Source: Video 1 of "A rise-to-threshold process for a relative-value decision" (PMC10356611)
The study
The authors ask how female Drosophila melanogaster choose when and where to lay each egg. They film behaviour and record from or manipulate descending neurons in the brain that are involved in egg laying.

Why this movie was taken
It is part of the basic description of egg-laying behaviour, before any neural recording. A gravid, freely walking female expresses the calcium sensor GCaMP3 in her eggs (UASp transgene, female germline), so eggs can be imaged through the cuticle. Fluorescence shows where an egg is, and brightness reports its calcium (brighter when calcium rises), a readout of egg activation. The fly walks on soft agarose with acetic acid and ethanol, in a low, sloped-ceiling chamber that keeps her upright and parallel to the imaging plane, in near darkness apart from 470 nm excitation from below. Single greyscale fluorescence view around one egg-laying event, chosen because it stayed in a small area and could be magnified. Recorded at 10 frames per s, played at 5x speed, compressed; no clock or scale bar is visible in the first and last frames. The fly is roughly 2.5 mm long.

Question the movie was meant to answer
Where is the egg, and how does its calcium signal behave, as the fly's posture and movement change around egg laying?

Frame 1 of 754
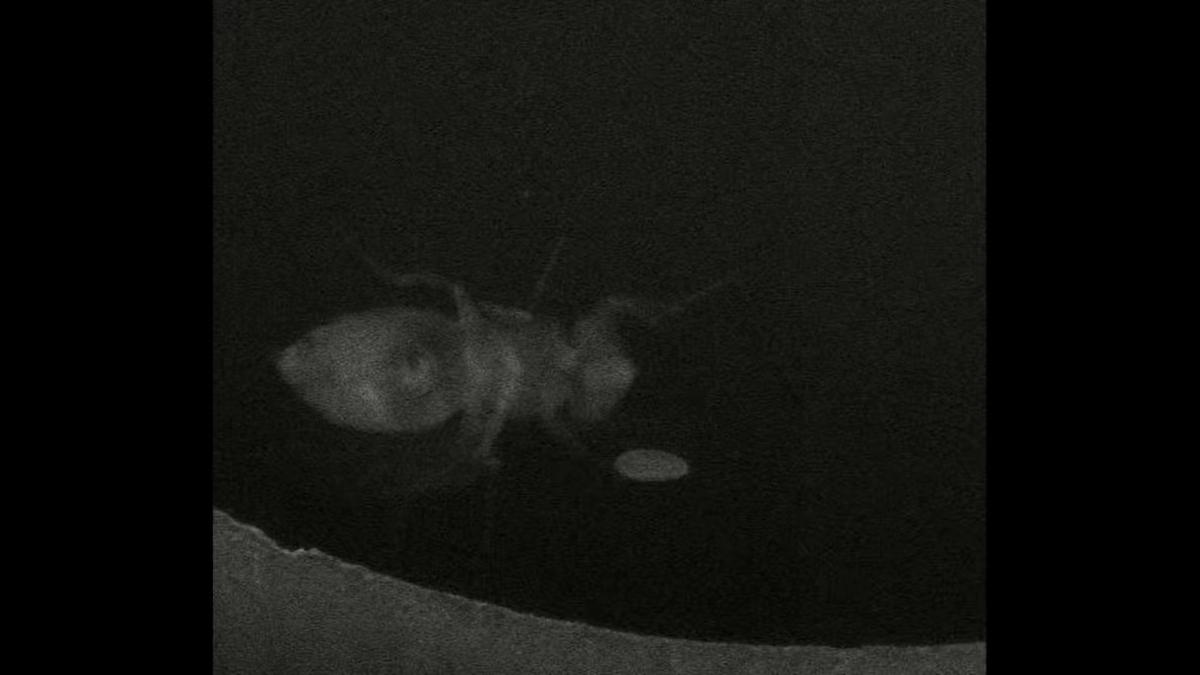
A gravid female carries mature, arrested eggs in two ovaries, each egg loaded with germline GCaMP3. In *Drosophila*, ovulation is known to squeeze one egg at a time from an ovary through the lateral and common oviducts into the uterus, where it can be fertilised. Swelling as the egg takes up oviduct fluid is needed for calcium to rise, partly through Trpm channels; pressure alone does not start the wave in isolated eggs (PMC8331238, PMC4400597). A single calcium wave, most often from the posterior pole, then helps restart meiosis and translation, without needing sperm. The female can then hold the egg while she samples substrates, before bending her abdomen and expelling it through the ovipositor. The movie asks how egg position and calcium line up with these behaviours.

Here the female stands with her abdomen extended straight and its tip tapered, so she shows no sign of bending to lay. Her abdomen glows diffusely, with only slightly brighter patches, and no single egg stands out as strongly calcium-high. That broad glow probably combines many stored eggs at low calcium with cuticle and gut autofluorescence, so I cannot yet say whether the uterus is occupied. An egg about one-fifth of her length, the expected half millimetre, lies beside her head. It was probably laid earlier, and its dim, even signal suggests no calcium wave is under way.

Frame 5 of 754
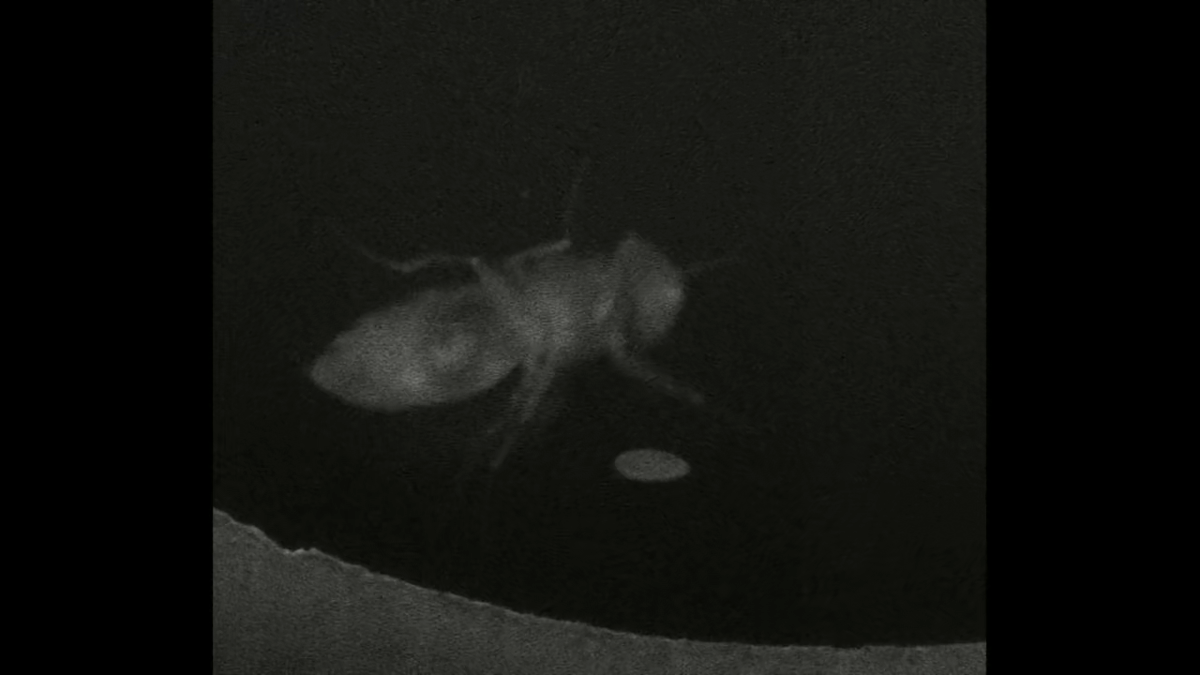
The female is walking and turning rather than preparing to lay. She reaches both forelegs forward, then pulls her body ahead and swings her head away from the laid egg by roughly 20 degrees, while the hind leg on the outer side, away from that egg, stays almost planted. This probably reflects unequal stepping on her two sides, the usual way insects steer, and it brings fresh agarose under the taste sensilla on her legs. Whether she is searching for a site or merely walking cannot be told from one turn.

Her abdomen stays straight with its tip trailing, so nothing suggests ovipositor contact or expulsion. The brighter abdominal patch travels with her and keeps its distance from the tip, so no egg visibly moves along the reproductive tract. It looks slightly sharper now, but body tilt during the turn could do that, so I would not call it a calcium rise. The laid egg keeps its even, dim GCaMP3 signal.

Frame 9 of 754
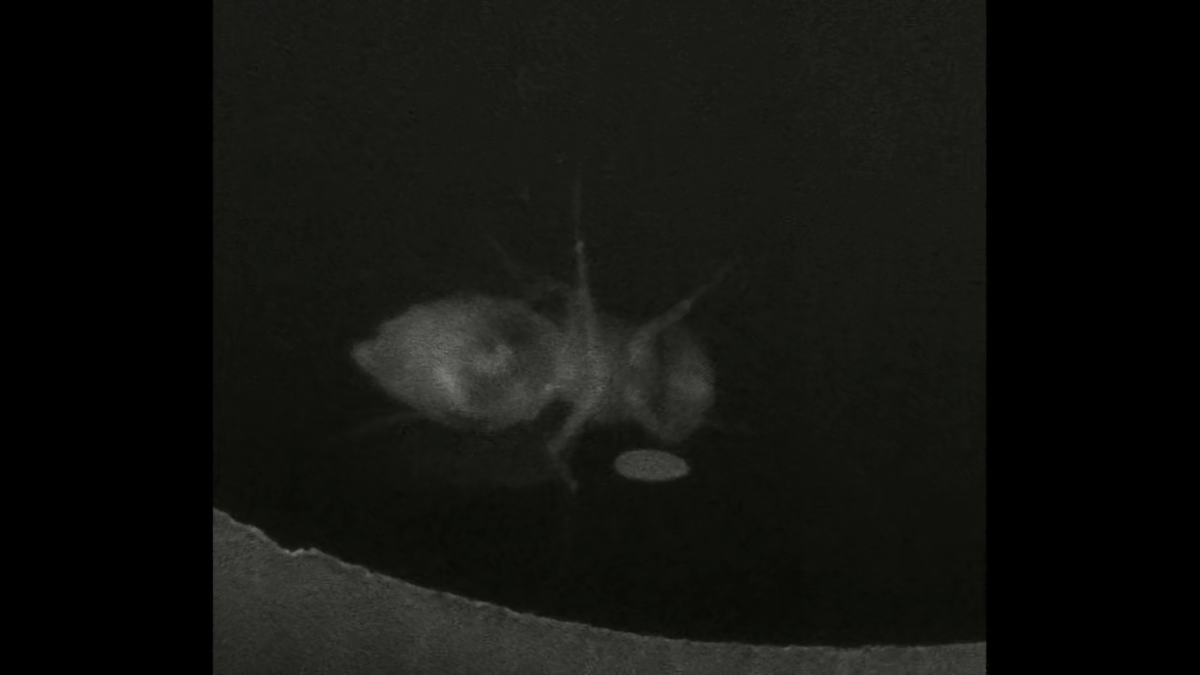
The female reverses her turn, swinging her head about 20 degrees back toward the laid egg until it lies almost beside it. Her legs first gather and reposition under the thorax, then the body pivots abruptly and holds the new pose, with a middle leg braced outward and the outer foreleg reaching ahead. Two opposite turns in quick succession fit local exploration. Her head and forelegs could be sampling agarose near the egg, but I see no clear contact, and the egg stays put.

Her abdomen looks shorter and broader, and its tip now forms a small nub. That could mean slight downward flexion or ovipositor extension, but pitch or roll during the pivot explains it equally well, so I would not call it egg-laying posture. The bright abdominal streak has sharpened further, yet keeps its distance from the tip, so no egg is visibly advancing. Tilt remains a sufficient explanation, and GCaMP3 shows no spreading calcium wave inside her or in the laid egg.

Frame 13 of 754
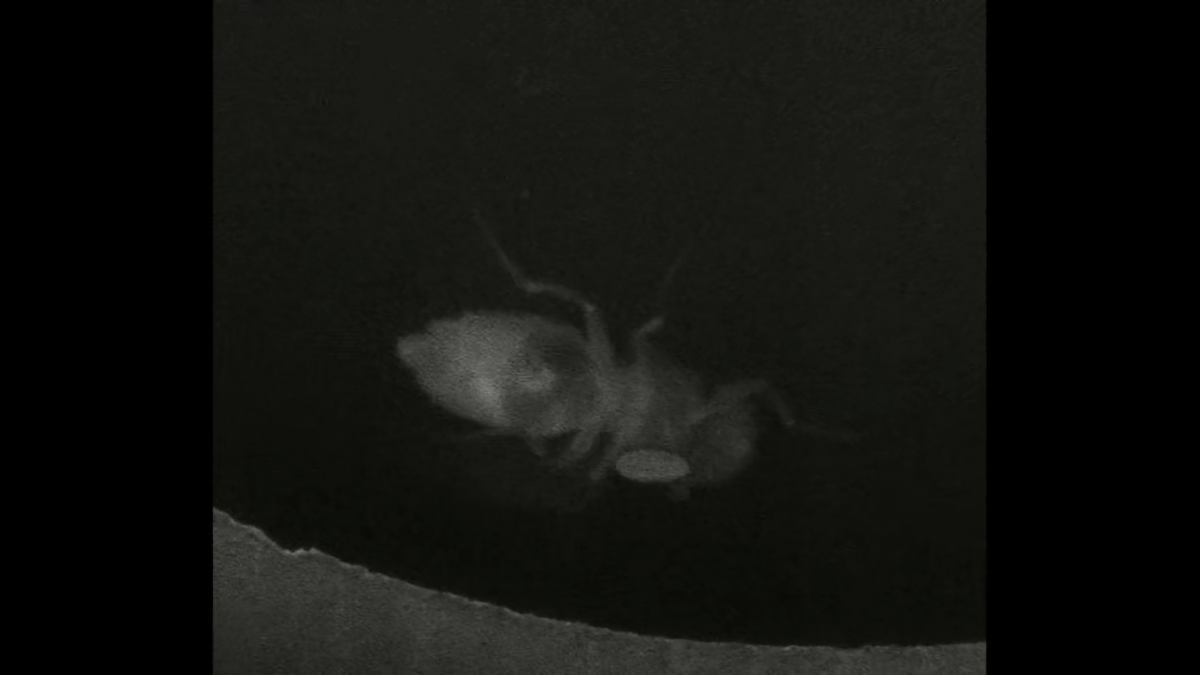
The female walks forward over the previously laid egg, still exploring rather than laying. Her head swings across it first, then her body advances by roughly half an egg length without settling, with a foreleg stretched ahead of her head. The egg remains fully visible against her head and thorax, as expected if it sits on or in the agarose between her and the camera below. It does not shift, so it is probably held by the gel. Her legs or mouthparts might taste it in passing, but overlap alone does not show contact.

The small nub at her abdominal tip persists through this new pose, which makes a momentary tilt a weaker explanation. It is probably the external genitalia or a slightly extended ovipositor, though her abdomen is still not clearly bent. The bright patch travels with the abdomen without moving tipward, and GCaMP3 shows no clear calcium rise there or in the laid egg.

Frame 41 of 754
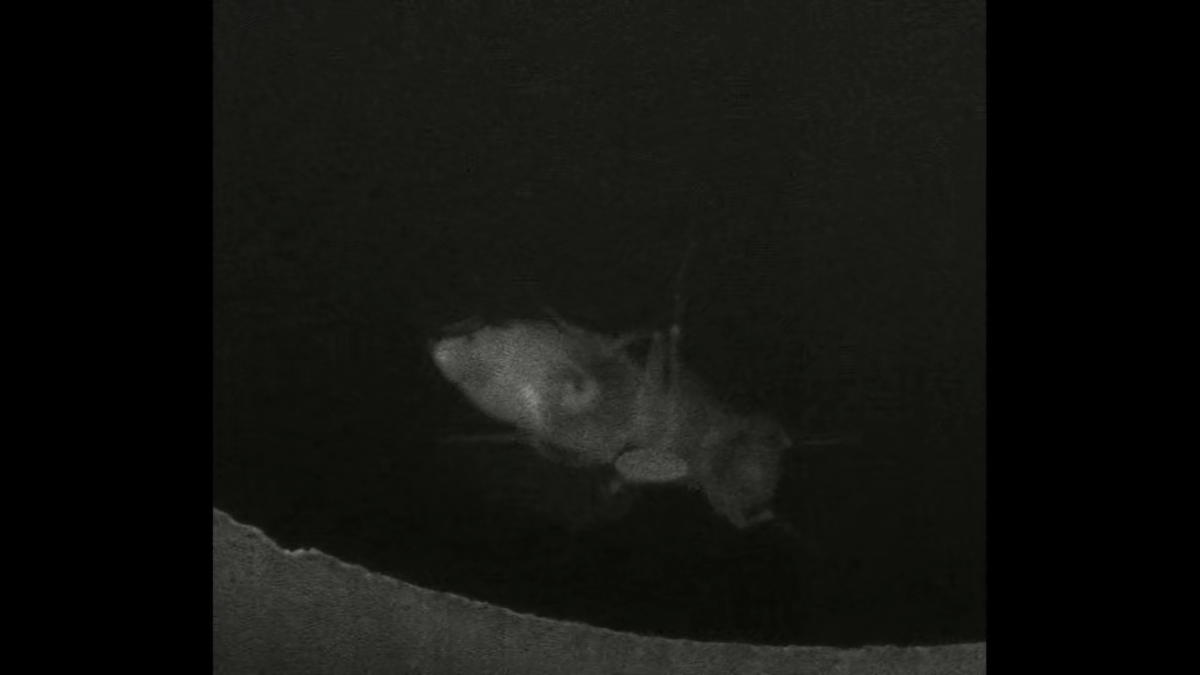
The female stops exploring and holds her position, which would suit a switch from walking to working her abdomen. She takes one quick step straight ahead, about half an egg length, which carries her head past the laid egg, then stands almost still with her legs planted. Only at the end does the outer hind leg draw forward beside the middle leg, in a step or a change of support.

During this pause her abdominal tip becomes more pointed and gradually brighter, by roughly a tenth. She may be lowering the tip or extending the ovipositor toward the agarose, which would bring it closer to the camera below. An egg near the outlet or autofluorescent cuticle could also add to the glow, so it is not yet evidence of a calcium rise. I see no egg outline there and no expulsion.

A hooked, ring-like structure in the front of the abdomen changes outline while she stands. It is probably a gut loop, perhaps moved by peristalsis, rather than an egg. The bright streak beside it stays put, and GCaMP3 in the laid egg stays even.

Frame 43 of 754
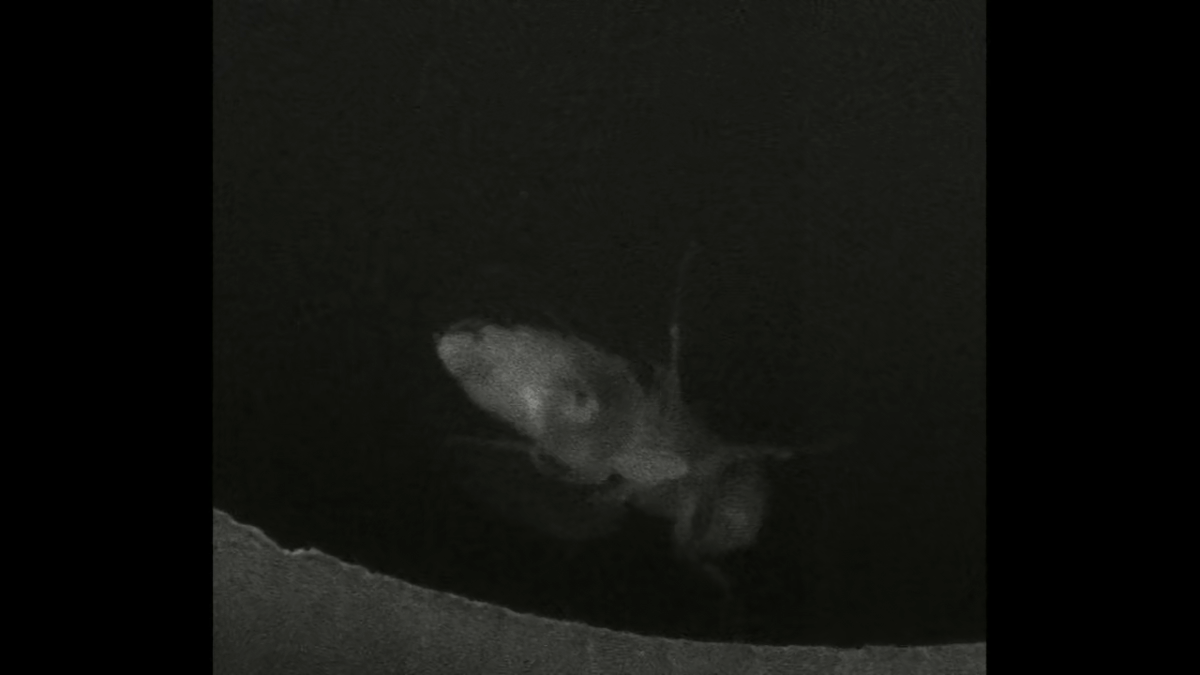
The female breaks off her brief pause and turns again, so she had not settled into laying. Her head and thorax swing roughly 10 to 15 degrees toward the side where the laid egg lies, while her abdomen moves much less. One outer leg keeps its foot planted and the one beside it has left its place, as expected if she pivots over a supporting leg while another steps. Her forelegs now spread to either side of the head, where their taste sensilla could meet fresh agarose.

Her abdominal tip becomes broader and blunter within this same turn, and its bright point dims only slightly. The quick change of shape favours a change in tip posture or height, and weakens my suggestion that she was switching to abdominal work. I see no egg emerging. The abdominal streak and presumed gut loop keep their places, and the laid egg, now more overlapped by her thorax, shows no clear GCaMP3 change.

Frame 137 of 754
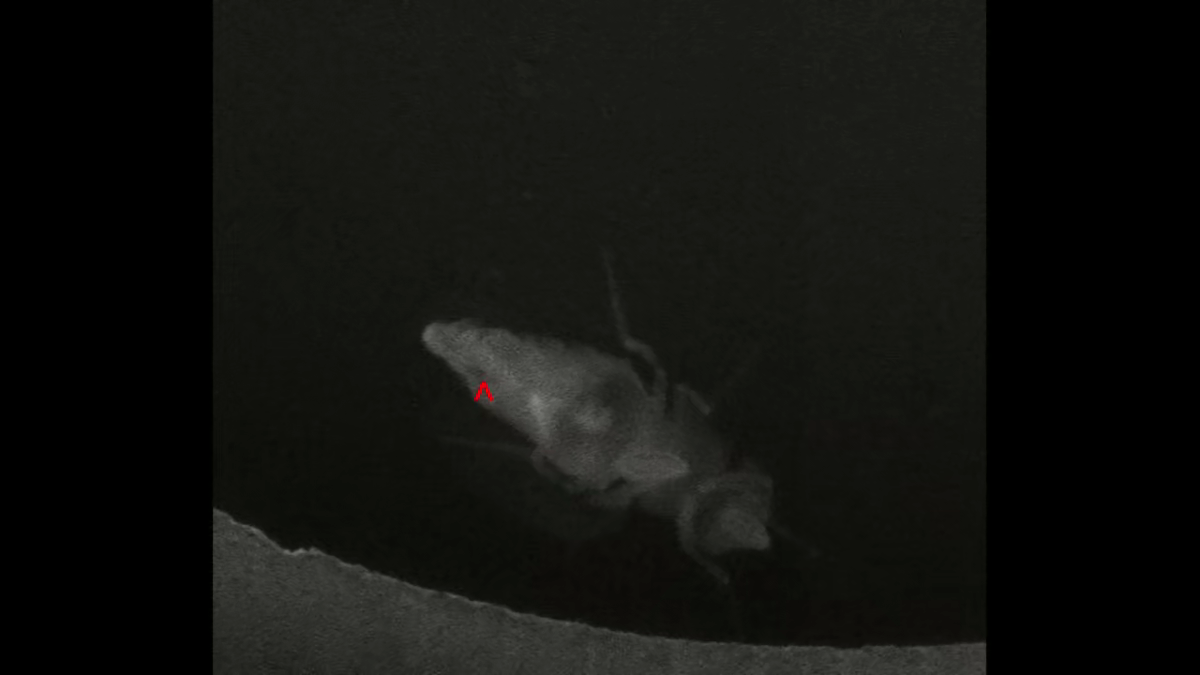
The female has now stopped walking and is working her abdomen, so the switch I backed away from at frame 43 looks real after all. After one last repositioning, her legs stay planted while the rear abdomen first remains blunt, with a dark patch forming on its flank, then draws out slowly into a narrow, tapered tip. Thorax and laid egg stay fixed while the tip moves outward by about a fifth of an egg length and the flank narrows by 10 to 15%, so the abdomen itself lengthens. The bright streak shifts slightly forward at the same time, so tip and streak end about a fifth farther apart.

Body-wall muscles probably squeeze the abdomen's girth, and the nearly incompressible body fluid pushes the tip back. Lengthening fits poorly with bending under to lay. It could accompany ovulation, in which octopamine is known to promote ovary contraction and oviduct relaxation, though ovipositor extension is also possible. An unlabelled female in the same study likewise lengthens while standing after each of three eggs, so stretching appears to belong to the repeating laying cycle.

The authors' arrow marks the narrowing flank, where I see a dim area but no egg outline. GCaMP3 shows no clear calcium rise. The gut loop has become a compact patch, perhaps displaced by the squeeze.

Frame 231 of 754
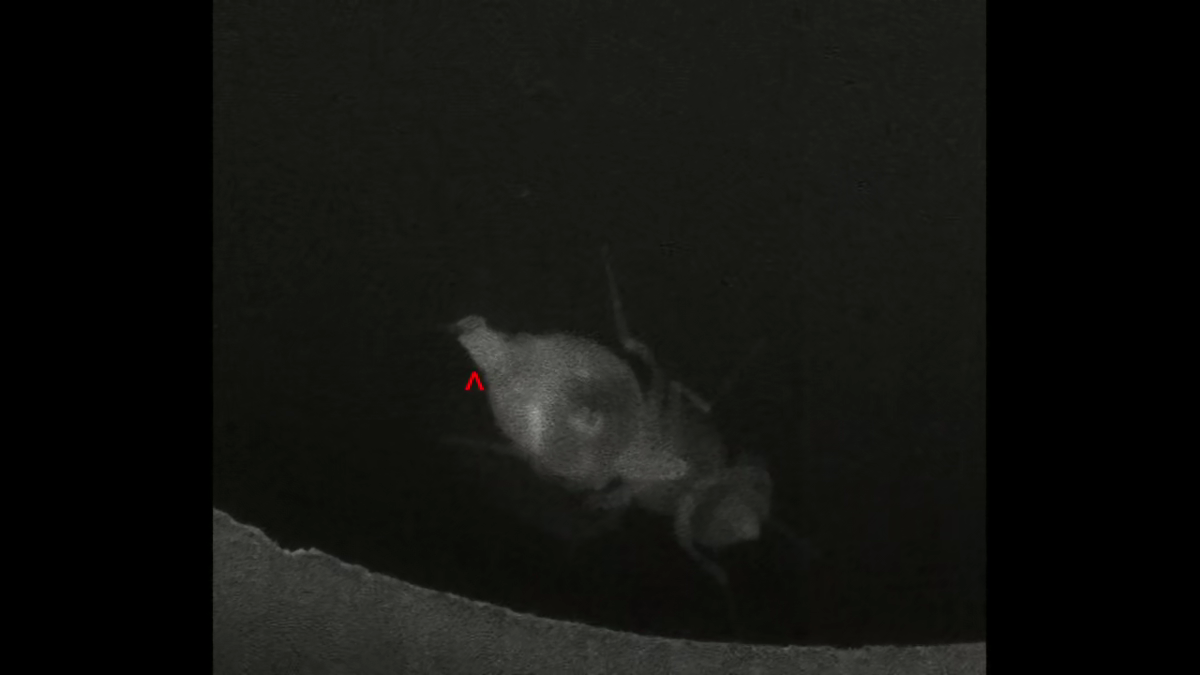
The female moves from a lengthening phase into a strong, localised contraction of the rear abdomen, while her legs stay planted. After a gradual start, the abdomen quickly shortens and becomes round in front, and its last segments narrow into a neck with a flared, darker-fringed tip, probably the genital plates. She then holds this shape for the last 4 s. Posterior body-wall muscles probably clamp those segments and push fluid forward, swelling the front. Downward bending could add to the shortening, but there is no sign of expulsion.

A held squeeze after stretching would suit ovulation, perhaps helping to seat an egg in the uterus; prolonged abdominal contortions are linked to ovulation in other females (PMC10713638). As the squeeze sets in, neck, streak and surrounding abdomen all brighten a little, probably because tissue bunches. Once the pose is fixed, only the neck at the authors' arrow goes on brightening, slowly, by about a tenth, while the rest stays level. A faint blunt inner edge also begins to show there, at about the laid egg's width. This is probably an egg whose calcium is starting to rise, though an egg sliding into better view could look alike; GCaMP3 shows no spreading wave. The gut patch reopens into a hook, suggesting its earlier compaction was reversible.

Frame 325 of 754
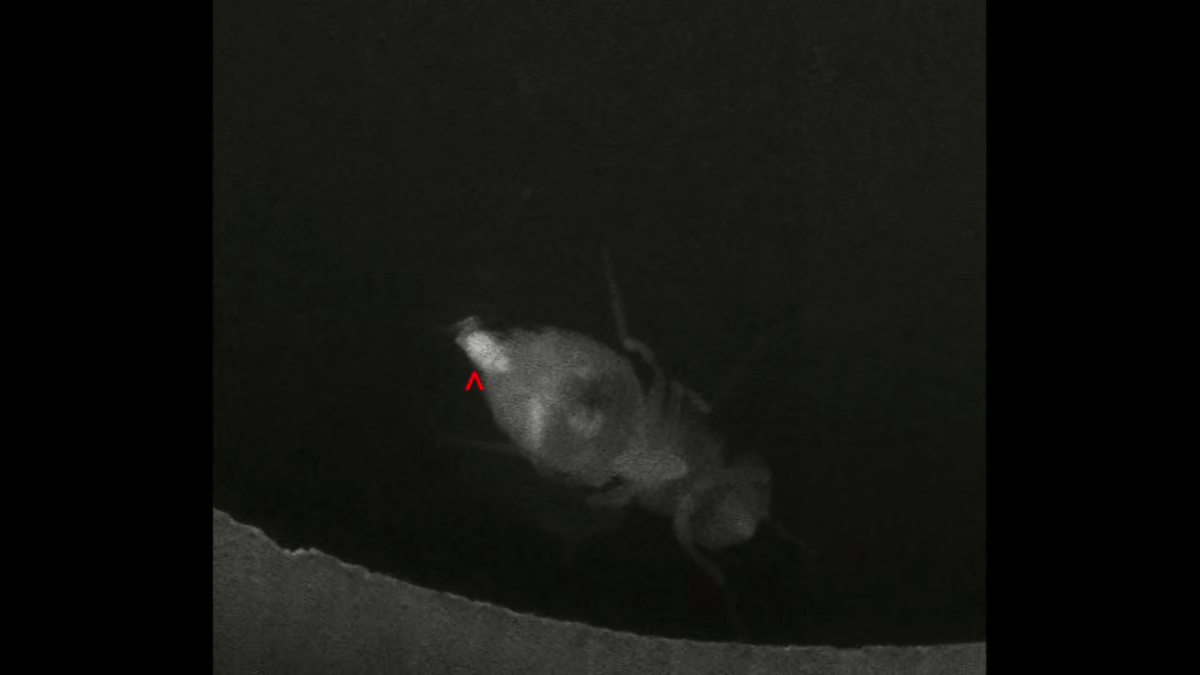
An egg now shows up in the female's rear abdomen, most likely in the uterus, and its calcium is probably rising as it activates. She keeps her legs planted and holds the contracted posture while GCaMP3 in the neck brightens steadily, roughly doubling in about 10 s, until a blunt-ended oblong stands out just inside the genital plates. It is as wide as the laid egg and about three-quarters as long, so its inner end may be hidden. The streak and the laid egg do not brighten with it, and the neck barely changes shape, so brighter illumination, bunched tissue or a tip moving toward the camera now explain the glow poorly. An egg sliding into clearer view could still contribute.

Swelling during ovulation probably opened Trpm channels, with release from internal stores sustaining the rise, as known from other work (PMC8331238). In isolated eggs the wave takes about two minutes to cross the egg (PMC4400597). Here the visible length brightens almost together, with the outlet end finally brightest and no wavefront travelling along it. A wave may already have crossed, or calcium may enter all round the cortex, or overlying tissue may blur a front. Nothing emerges, so this egg's calcium rises before laying, which supports reading the stretch and squeeze as ovulation.

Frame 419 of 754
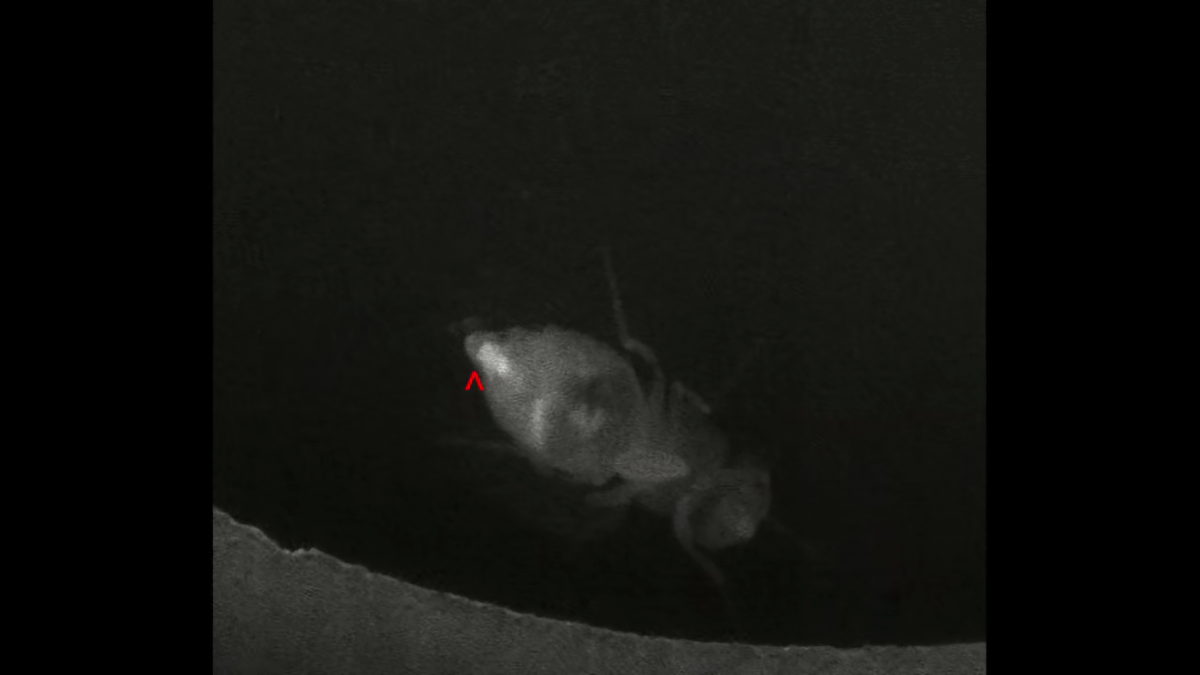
The female keeps the egg in her uterus and eases her abdominal posture instead of pushing it out. Her legs stay planted while the flared tip is replaced, mostly early in this interval, by a dim, rounded cap, the neck merges into a broader rear abdomen, and the new shape then holds. She has probably relaxed part of the squeeze and closed the genital plates over the egg.

The GCaMP3-bright oblong now lies behind that cap. Its outlet end retreats inward by about a fifth of an egg length, and a new dim extension appears beyond its inner end, while the streak stays in place. So the egg probably slides back up the tract a little as the squeeze relaxes, with its inner part now under thicker abdominal tissue; a tilted egg could look similar. The oblong looks no dimmer: its brightness levels off early in the interval and then holds, well above the streak and the laid egg. Calcium has therefore probably stopped rising and remains elevated. That the signal outlasts the tight neck further weakens bunched tissue as its cause.

